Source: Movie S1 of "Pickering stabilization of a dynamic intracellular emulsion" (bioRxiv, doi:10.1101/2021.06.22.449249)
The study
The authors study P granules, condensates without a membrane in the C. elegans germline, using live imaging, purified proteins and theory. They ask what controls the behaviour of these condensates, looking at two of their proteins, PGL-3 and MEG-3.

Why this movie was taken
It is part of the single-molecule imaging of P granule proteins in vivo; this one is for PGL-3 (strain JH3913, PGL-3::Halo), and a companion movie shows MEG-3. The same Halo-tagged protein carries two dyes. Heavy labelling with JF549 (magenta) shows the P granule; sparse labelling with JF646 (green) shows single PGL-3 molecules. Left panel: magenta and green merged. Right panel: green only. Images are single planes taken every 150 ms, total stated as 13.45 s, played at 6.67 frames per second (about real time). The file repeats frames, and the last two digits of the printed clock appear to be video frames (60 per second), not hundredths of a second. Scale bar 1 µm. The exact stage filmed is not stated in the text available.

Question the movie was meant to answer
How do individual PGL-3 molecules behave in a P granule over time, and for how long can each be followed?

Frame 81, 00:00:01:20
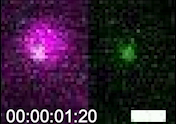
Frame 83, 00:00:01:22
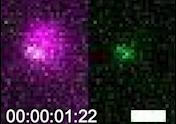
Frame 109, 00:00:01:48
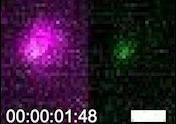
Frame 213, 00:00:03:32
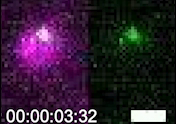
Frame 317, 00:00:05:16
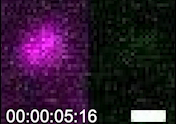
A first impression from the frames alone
PGL-3's two longest dwells are both at the granule's rim, while passages through its middle last only an exposure or two. Seen: at 1:58-2:46 the tagged molecule is bright and compact but sits beside the JF549-rich core, roughly 0.45-0.5 µm from its centre. The second dwell, on the other side, is also at the edge. By contrast, the spot is near the middle only briefly, around 3:20 and 10:40. The notes tied rim positions mainly to dim signals that could be out of focus, but the first rim dwell is bright and sharp. Known: in other C. elegans embryo work MEG-3 forms non-dynamic clusters on the PGL core's surface. Inference: PGL-3 could be slowed at an interface layer or by contact with surface clusters or RNA, and move more freely in the core. Counter-example: the third molecule pauses for about 0.6 s only 0.2-0.3 µm from the middle (about 11:28-11:52). Two dwells in one granule, in a single plane, cannot establish a rule.

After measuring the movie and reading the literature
PGL-3 pauses once; a rim effect is unproven
One of two brightly seen PGL-3 molecules probably slowed for about 1.4 seconds in the outer part of a P granule, but that position may be chance, and the other long 'rim' stay is a dim, blurred signal that may be out of focus, so a sticky granule surface is not shown.

The tests that would decide this are missing: there is no depth information, no MEG-3 in the same granule, no mutant, and only two bright PGL-3 tracks in one granule. The available location test, radius against step size, was not significant (rho -0.14, p 0.34).

P granules are PGL-3 droplets with slow MEG-3 clusters on their surface. The first reader proposed that PGL-3 itself lingers at the rim. I reduced the movie to its 93 exposures, corrected the panel offset, tracked spots relative to a granule centre fitted with the spot masked, and compared them with simulated diffusion in a ball.

One of two bright tracks has a slow stretch. The molecule stays within 0.15 µm for nine exposures (1.35 s), with steps of 0.090 µm rms against 0.212 for its whole track. One-speed diffusion produces this in 0.05-1.4% of cases at the movie's own speed, but in 2-13% at the paper's lower mean mobility. A planted slow episode is found 81% of the time. Slowing is likely but not proven.

Its place is ambiguous. It sits about 0.42 µm out, 0.84-0.90 of the half-maximum radius, after starting at 0.28-0.32 µm. If the granule is 0.65 µm in radius, chance puts the slowest stretch that far out in 41-48% of tracks; if 0.55 µm, in only 7-19%. The latter, and the smaller median steps outside 0.4 µm, lean towards the reader. Molecule 1's central visits are single exposures, as the reader said; molecule 3's last up to three.

The second dwell is different in kind. It is about three times dimmer, half again as broad, and outside the half-maximum outline. It persists while another molecule moves elsewhere, fades, and a similar signal returns. I infer an emitter largely out of focus; it may or may not be attached to the surface.

In Movie S2 three MEG-3 spots stay fixed near the edge for 12 s. The first dwell overlaps their radii, so contact with MEG-3 is possible but untested.

The paper shows this molecule in Fig. 1C and a few slow PGL-3 trajectories in Fig. S2A, without location; its plotted PGL-3 dwell times end near 1.1 s, so these are unusually long-lived examples. Switching between confined and mobile states is known from reconstituted condensates (PMC10264073), and edge confinement from others. What remains new is one candidate pause in a living P granule.

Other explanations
(a) Binding at the interface or to a MEG-3/RNA cluster: about 12% for the first dwell. FOR: radius overlaps MEG-3 spots in S2; steps tend to be smaller outside; MEG-3 binds PGL-3 directly; the flank signal stays put beside the granule. AGAINST: it starts at 0.28-0.32 µm and drifts outward; no MEG-3 or RNA label; rho not significant.
(b) Chance under one diffusion coefficient: about 20%. FOR: 2-13% at the paper's mean D; a 9-exposure stay within 0.15 µm occurs in about 20% of such tracks. AGAINST: 0.05-1.4% at this movie's own speed.
(c) Camera or chromatic offset (two cameras): could shift radii, not create slowness; uncheckable.
(d) Granule or stage motion: no, lab and granule frames agree (0.091 and 0.090 µm).
(e) The flank signal is a surface-bound molecule above or below the focal plane, several molecules, blurred local motion, or an adjacent structure: none excluded. Whether it is attached to the granule is undecided: scatter in lab and granule frames is the same (0.05/0.07 µm). Its return at 795 could be molecule 3 moving there.

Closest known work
Nearest: PMC10264073 (opened by passages): single molecules in reconstituted synaptic condensates switch between confined and mobile states. Same: a slow stretch within a mobile track. Differs: purified proteins, many tracks, not linked to the rim.
PMC12047979 (opened): FUS and RNA slowed in nanodomains that become peripheral with guest molecules or ageing. Same: slow zones near the edge. Differs: in vitro, with radial statistics.
PMC10526803 (opened): single mRNAs held at stress-granule and P-body boundaries in cells. Same: boundary confinement in vivo. Differs: RNA, not a scaffold protein.
PMC8238508 (opened): MEG-3 layer on PGL-3 and direct binding; mechanism only.
PMC8758715 (not opened): commentary on the published source paper.
What is left as new: one candidate slow episode within one PGL-3 track in a living P granule; its link to the rim is untested.

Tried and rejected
Masking the bright spot moved the first dwell outward from about 0.37 to 0.43 µm, so the unmasked centre was dropped. My first draft said molecule 3 stayed central for 4 exposures; with the masked centre the longest visit inside 0.26 µm is 3. My first draft called the outer position simply 'chance'; a tighter test shows this depends on granule radius. An early simulation used a 12-exposure threshold instead of the observed 9, and a check assumed two-thirds exposure; Methods say exposure equals interval, so checks use full exposure. Brightness does not explain step size (rho -0.22 and -0.18, not significant). Excess magenta under the bright spot was not interpreted because of compression or bleed-through.

